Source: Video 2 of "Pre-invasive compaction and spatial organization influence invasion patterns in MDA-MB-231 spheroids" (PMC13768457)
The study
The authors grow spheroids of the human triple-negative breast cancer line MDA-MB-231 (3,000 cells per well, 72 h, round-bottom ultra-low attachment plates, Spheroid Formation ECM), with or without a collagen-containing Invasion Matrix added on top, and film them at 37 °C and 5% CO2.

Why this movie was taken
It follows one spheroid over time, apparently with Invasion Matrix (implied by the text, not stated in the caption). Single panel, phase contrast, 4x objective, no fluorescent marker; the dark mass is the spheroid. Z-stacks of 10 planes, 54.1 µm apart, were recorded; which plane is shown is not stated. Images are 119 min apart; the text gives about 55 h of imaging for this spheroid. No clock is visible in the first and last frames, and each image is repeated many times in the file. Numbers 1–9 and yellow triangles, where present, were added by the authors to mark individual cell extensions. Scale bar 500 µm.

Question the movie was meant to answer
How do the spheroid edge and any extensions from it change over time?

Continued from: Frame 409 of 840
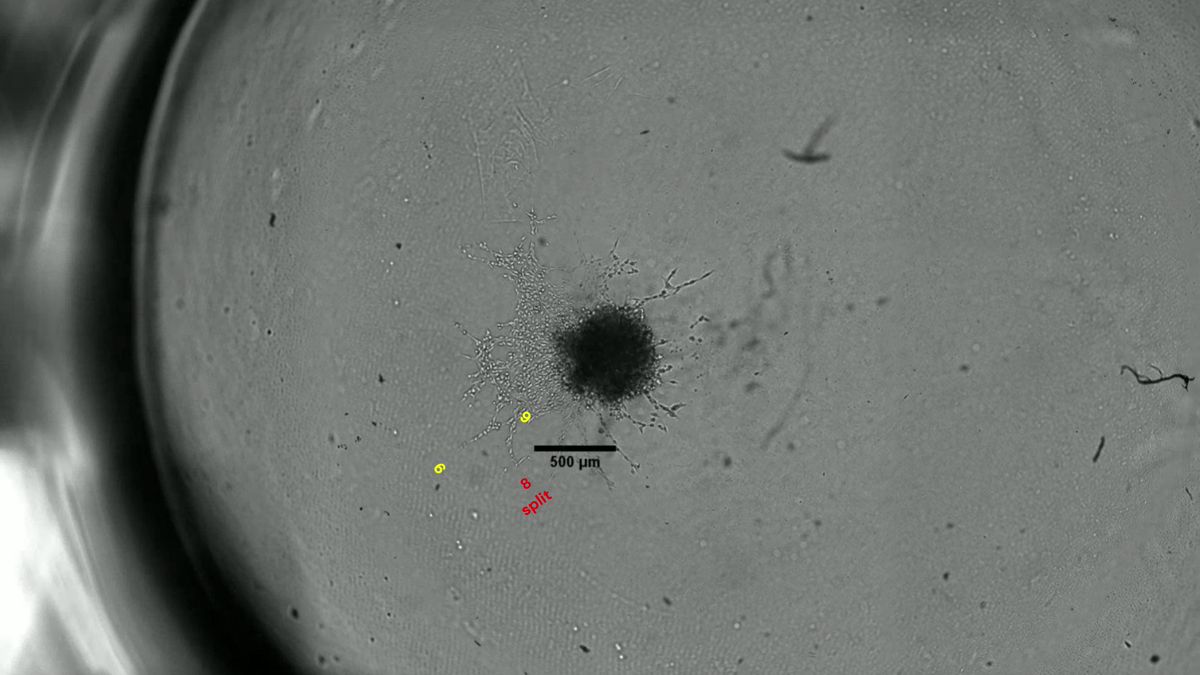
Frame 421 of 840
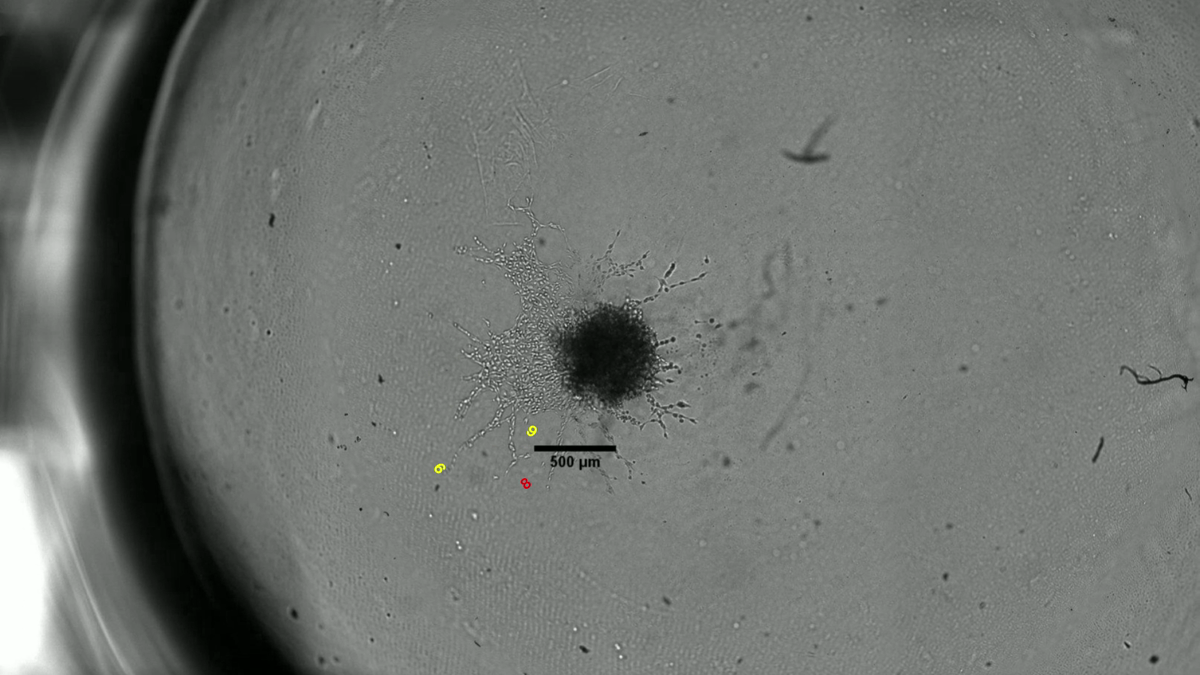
By about 28 h, the wall-facing MDA-MB-231 cells are sending pointed radial strands out of the filled-in network, so lateral filling is giving way to renewed outward invasion. In one interval, a mid-fan leader, the upper-shoulder tip and the strand nearest label 6 have each moved roughly 70–170 µm farther out. The strand near label 8, already split at its tip, has become a more continuous beaded file without clear advance. Crowding behind may help push cells into new paths, although leader traction and matrix remodelling could do this without it, and sharper focus may exaggerate the gains.

On the compact flank, the upper strand hardly advances, but its slender segments now look like separate, shorter bodies. This supports a file of several cells, some probably contracting after stretching. The lower flank strand, which had stalled, has branched further and gained up to 100 µm, so its leader had paused rather than stopped. The dark body has widened slowly, from under 600 µm at the start to about 650 µm, through division, loosening of the rim or both.

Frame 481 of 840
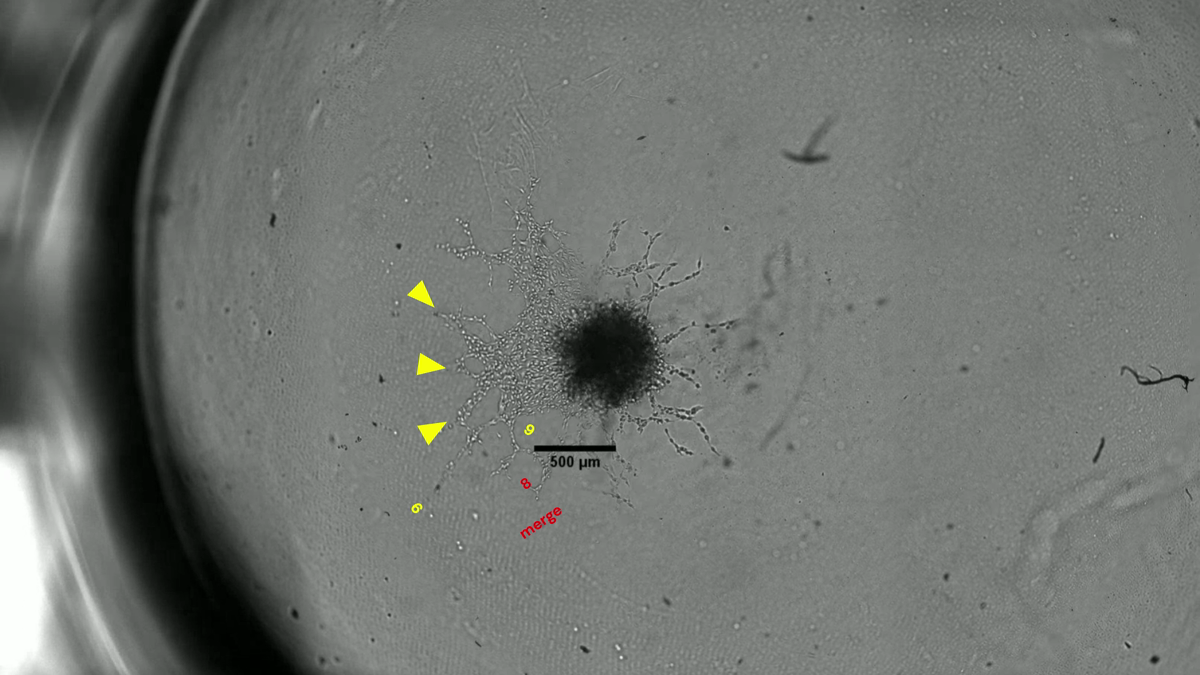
By about 32 h, the MDA-MB-231 cells are consolidating the new leader paths into thick multicellular strands while invasion spreads around more of the rim. On the wall-facing flank, the authors' arrowheads mark three mid-fan extensions. The uppermost, a faint thread before, is now a beaded file about 100 µm longer, which again fits followers filling a leader's track. The shoulder tips advance by roughly 100 µm and strand 6 by about 200 µm. Extension 8 is marked as merging, so neighbouring cells probably still converge on shared paths.

The compact flank changes most. Where only scattered bodies lay, a strand grows to about 250 µm in the first 2 h and nearly 500 µm in the next, and the lower strand has split into two long branches, gaining up to 250 µm, mainly in the last 2 h. Sharper focus may exaggerate this. The older upper strand has drawn back slightly, so leaders there act independently.

A dark particle about 1 mm beyond the rim, almost still until about 18 h, has now moved some 70 µm toward the spheroid while other distant debris has not. Traction is probably reaching far into the matrix. The dark body measures about 670 µm.

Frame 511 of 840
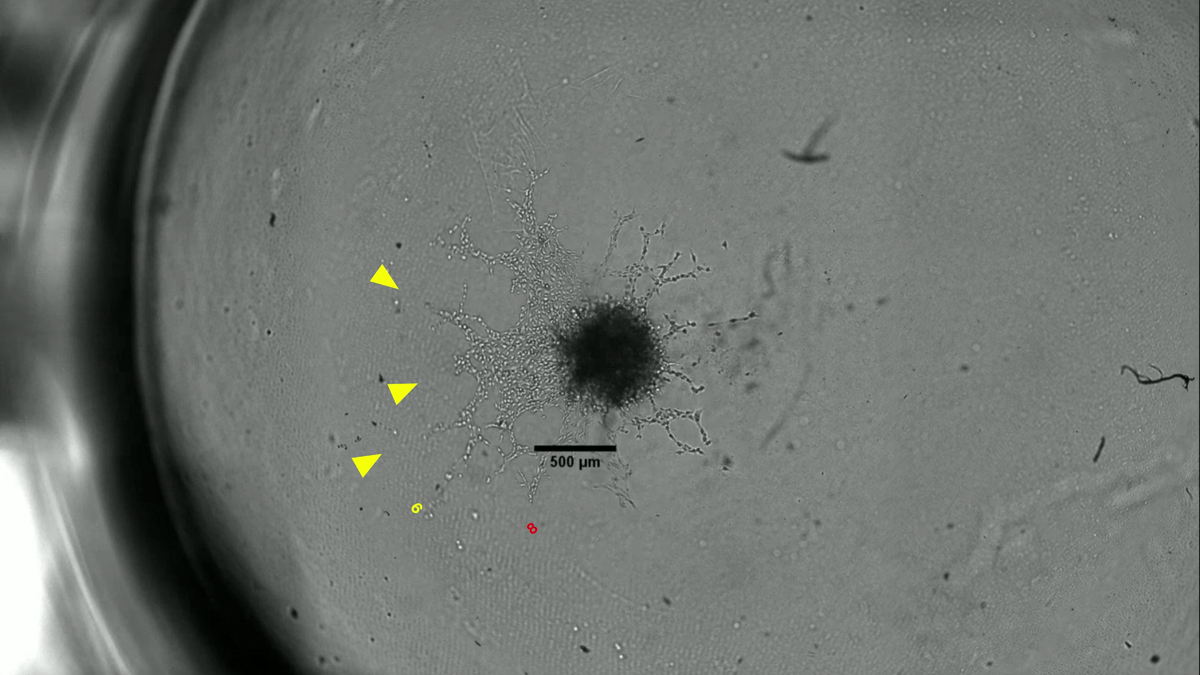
By about 34 h, the MDA-MB-231 cells are thickening and branching existing strands more than opening new fronts. On the wall-facing flank, the upper-shoulder stem is fuller and has sprouted short side branches, while its farthest tips gain only tens of micrometres. The uppermost mid-fan strand has put out a side branch, and the lowest has a faint tip perhaps 150 µm farther out. The authors' arrowheads now sit beyond the visible tips, so their shift does not measure cell advance. Followers probably widen proteolysed tracks, then branch where the matrix yields, though division may contribute.

On the compact flank, the middle strand has lengthened by roughly 130 µm, to about 600 µm from the rim. The two lower branches now bend toward each other, almost closing a loop, and the outer one has drawn back slightly. Leaders pulling on shared collagen could converge this way, but whether they touch is unresolved. The dark body has widened further, to about 680 µm with its rim.

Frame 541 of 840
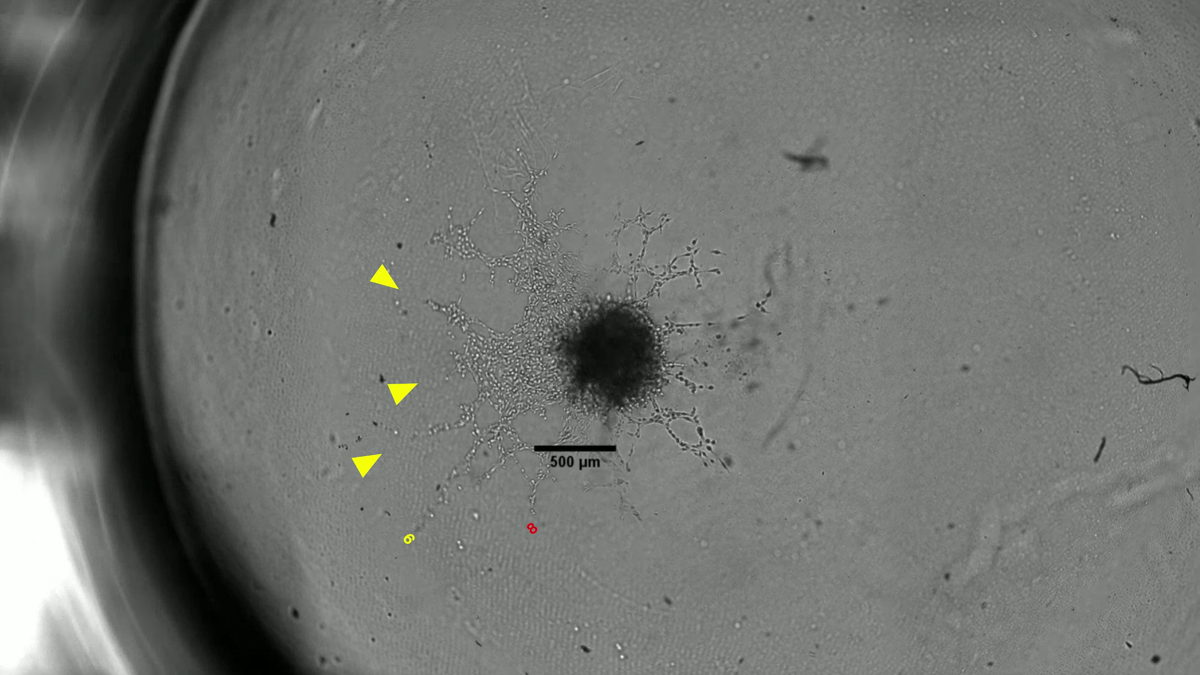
By about 36 h, the MDA-MB-231 cells on the compact flank are making most of the new outward progress, while the wall-facing network mainly thickens. The middle strand's leader has gone roughly 150 µm farther, to about 700 µm from the rim, and has turned sharply near its tip. Leaders commonly steer along collagen fibres or around dense matrix, so a local change in matrix probably redirected it. The two lower branches now appear to meet, with a common front of dark bodies beyond. That supports convergence on a shared track, although a dark particle already sat where the front ends, so its gain of up to 150 µm is uncertain. In the upper strands, bodies at the tips look more separate, suggesting looser cell–cell contact there.

On the wall-facing flank, the uppermost mid-fan strand is fuller without clear advance, as followers probably fill its track. Strands 6 and 8 gain up to about 100 µm. The dark body, including its rim, is now about 690 µm wide, so the spheroid keeps widening as it sheds cells.

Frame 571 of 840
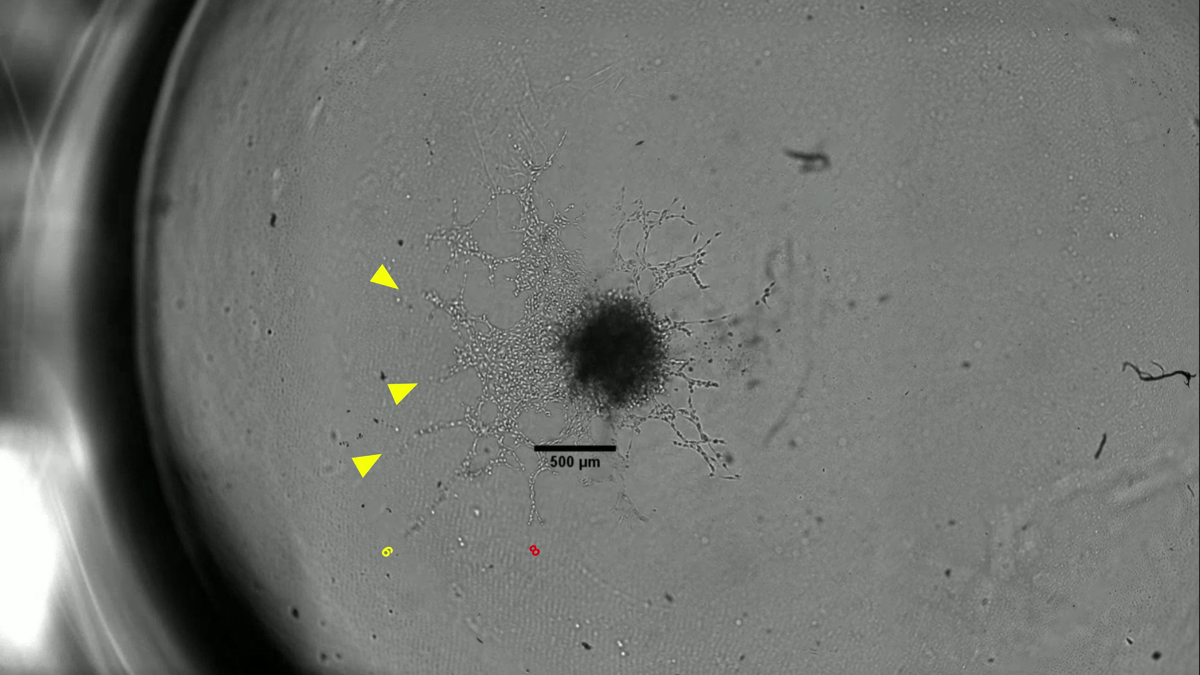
By about 38 h, the MDA-MB-231 cells are linking and reshaping existing branches more than opening new fronts. On the compact flank, the upper strands have sprouted thin arching links that outline a partial loop, and a neighbouring branch has a longer, forked tip. Leaders probably meet by following shared collagen tracks or pulling on the same fibres, though overlap in depth could also look like joining. The two lower branches lie closer together, their loop narrowed, while their front gains roughly 50–100 µm. The middle strand's leading bodies advance only tens of micrometres and still show a gap behind them, so detachment there is plausible but a fine tether is not excluded.

On the wall-facing flank, the lowest mid-fan strand extends by roughly 100–150 µm and bends near its tip, while strand 8 becomes a more continuous beaded file with little gain. This again suggests followers filling a leader's path, although sharper focus may contribute. The dark body with its rim is about 700 µm wide.

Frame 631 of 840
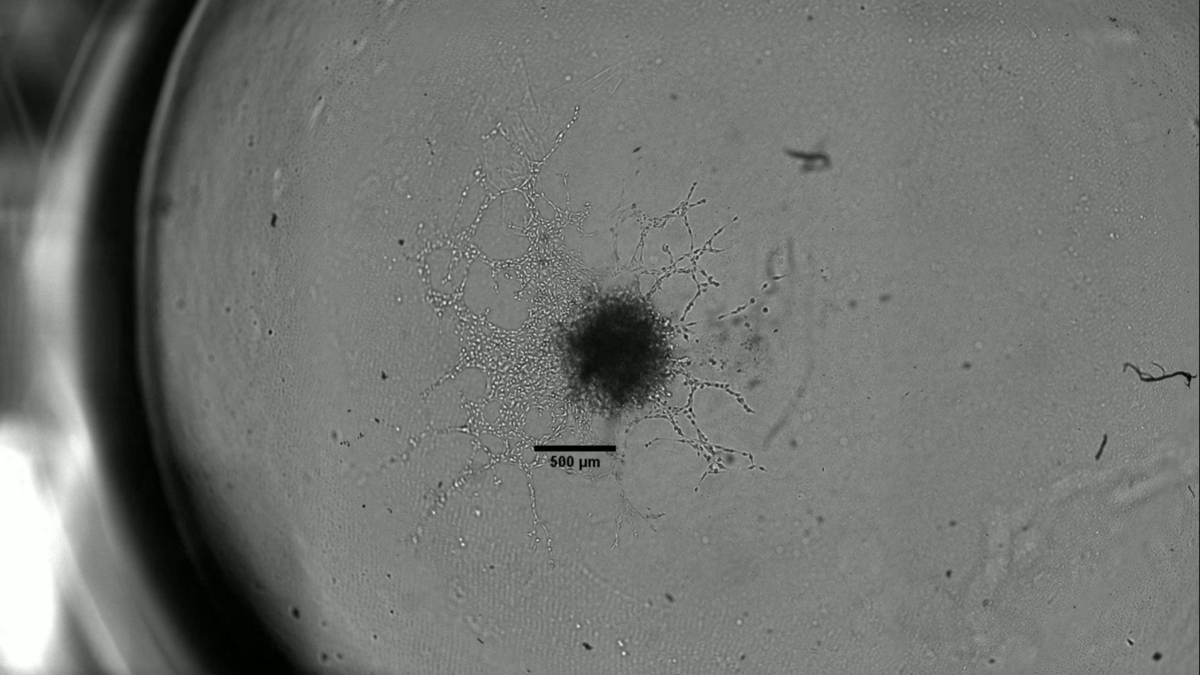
By about 42 h, the wall-facing MDA-MB-231 cells are joining separate strands into a net. The upper-shoulder stem, the tuft below it and the uppermost mid-fan strand have become linked by beaded cell bridges, in steps over the last 4 h, enclosing several cell-sparse gaps. Cells probably bridge neighbours along collagen fibres tensed between them, then strengthen the link as followers arrive, although overlap in depth could mimic contact. The authors' labels have gone, and individual extensions are now hard to follow. The shoulder's leading file has gained nearly 200 µm, to roughly 1.2 mm from the rim.

On the compact flank, links are less stable: the upper arches have partly given way to straighter, forked strands reaching 100–200 µm farther. The middle strand, which had led there, has lost its visible connection to the rim: a short file and scattered single bodies now lie beyond a gap. Weak cell–cell adhesion probably lets such files break off, though a tether out of focus is possible. A lower strand has advanced about 250 µm, and the two lowest branches share a denser node from which new tips spread.

The distant particle has come in about 50 µm more in these 4 h, so inward matrix movement probably continues. The dark body with its rim has reached about 725 µm.

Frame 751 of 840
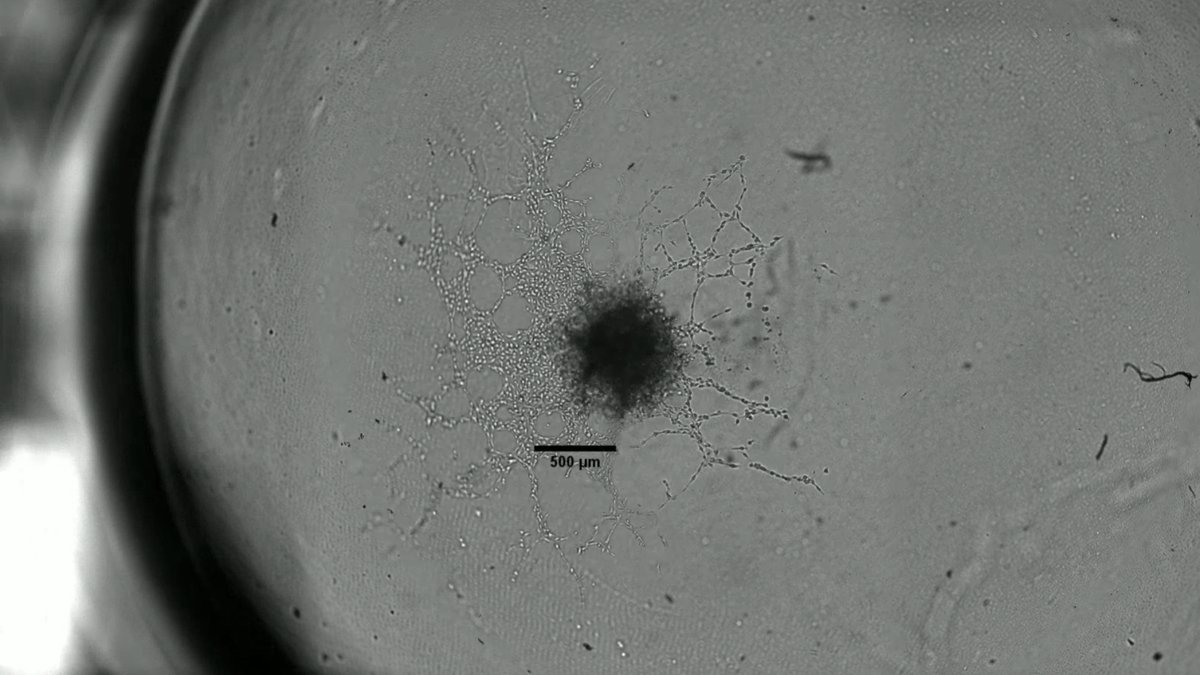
By about 50 h, the MDA-MB-231 cells have turned invasion into a network on both flanks. On the wall-facing side, they have divided the large cell-sparse gaps into smaller, rounder meshes bordered by beaded cell files. Cells probably pull on shared collagen until neighbouring strands meet, and the tension may round the openings. MDA-MB-231 can form similar vessel-like networks in Matrigel (PMC4484441), but nothing here shows true tubes.

On the compact flank, the upper forks have joined stepwise into polygonal meshes, some closed by 48 h and more in the last 2 h, so those links are no longer merely transient, although depth overlap could still mimic some junctions. Their leaders also gained 200–300 µm. The longest lower strand advanced steadily by roughly 350–400 µm, to about 1.2 mm from the rim, so linking has not halted invasion. The broken middle strand did not rejoin the rim and shortened into scattered bodies.

The distant particle has moved about 100 µm inward in these 8 h, in keeping with a network that pulls on its matrix. The spheroid is not being used up: its dark body, with a broader granular rim, has grown to nearly 800 µm, and its densest part to about 590 µm from 500 µm at the start. Division probably replaces departing cells, while loosening widens the rim.

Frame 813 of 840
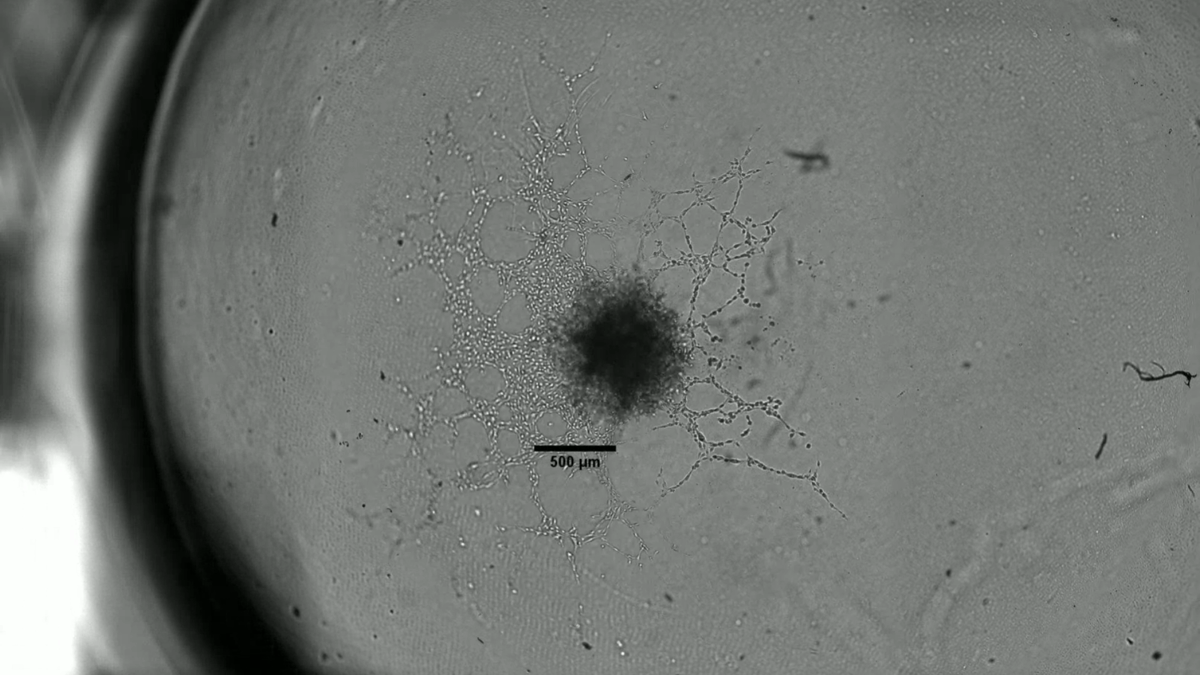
By about 54 h, the MDA-MB-231 cells are remodelling their network while a few leaders keep invading. On the compact flank, the upper meshes persist but have changed outline, with several smaller polygons now nearer the rim. This supports real cell links, though their remodelling suggests that cells still exchange contacts as tension shifts in the matrix. The longest lower strand has extended a thin tip by roughly 200 µm, mostly in the last 2 h, to about 1.3–1.4 mm from the rim. Its neighbour has also turned outward and lengthened.

On the wall-facing flank, cells at the lower margin have closed an open arc into a rounded mesh, then gathered at a dense node with short spikes. Traction probably draws cells together there, from where new leaders can set out. The older large meshes mostly persist, so the net is fairly stable.

The distant particle has moved another 70 µm toward the spheroid in 4 h, its fastest approach so far, so inward matrix movement appears to be accelerating as the network spreads. The dark body has widened to about 810 µm including its broad granular rim, so the spheroid still gains width while feeding the strands.

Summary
The MDA-MB-231 spheroid behaves as a reservoir of weakly cohesive, mesenchymal-like cells. Rim cells trade neighbour contacts for matrix contacts, probably by integrin grip, actomyosin traction and proteolysis, none of which is labelled here. For about 4 h the cells consolidated, closing clefts on the loose, wall-facing flank. By about 8 h that flank sent out thin processes, and by 12–14 h a fan of strands reached roughly 430 µm and became beaded. The compact flank followed with a distinct strand by 18 h. From 20 to 28 h, strands branched, merged and filled in sideways, then leaders set out again. From 32 to 38 h, existing tracks thickened while the compact flank gained most new reach; its leading middle strand then lost its visible link to the rim. From 42 to 54 h, strands joined into meshes on both flanks as some leaders continued to about 1.2–1.4 mm. Meanwhile particles near the rim moved 40–110 µm inward within 16 h, and one lying about 1.1 mm beyond it moved some 320 µm inward, almost all after 18 h. The dark body widened from about 580 to 810 µm with its rim, and its densest part from about 500 to 600 µm.

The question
The edge changed from a lobed outline to a rounder one, then to a broad granular rim feeding invasive strands. Extensions appeared, lengthened, branched, merged, occasionally drew back or broke off, and finally formed a network. Frames 1, 121, 211, 409, 541 and 813 show this sequence; frame 409 repeats the image at about 26 h. The movie answers clearly for the overall course, but only partly for individual extensions. Merging, the 2 h interval and the loss of labels by frame 631 prevent continuous tracking, and reach depends on the focal plane shown. In the authors' companion movie without Invasion Matrix, a spheroid also closed a cleft and widened over about 54 h, from about 550 to 650 µm, but sent out no strands. That suggests compaction and growth do not need the added matrix while strands do, but one spheroid each cannot prove it. Migration and division cannot be separated.

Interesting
First, invasion began where the aggregate was loosest, and the compact flank lagged by about 10 h. Weak local cohesion may set the exit site, although uneven matrix could too. Confidence is moderate. Score initial compactness against first exit by angle across many spheroids, with collagen imaged by reflectance.

Second, particles moved inward beside the compact flank before it sent out cells, and far ones sped up as the network spread. This is the best sign here that the cells pull on their matrix. Confidence is high in the movement, moderate in traction, since few particles could be followed. Embedded beads with and without myosin II inhibition would test it.

Third, crowded, bright cells formed a broad net beside the wall, while slender, dark files formed polygonal meshes opposite. In the authors' z-stack of another spheroid, strands change from bright to dark with focal plane, so these fronts probably lie at different heights, and part of the difference is optical. Confocal stacks with labelled nuclei and collagen would separate depth from behaviour. Both nets kept open meshes after about 42–48 h, which may reflect tension along linked files; cutting single links by laser would show recoil, and sections would show whether any strand has a lumen.

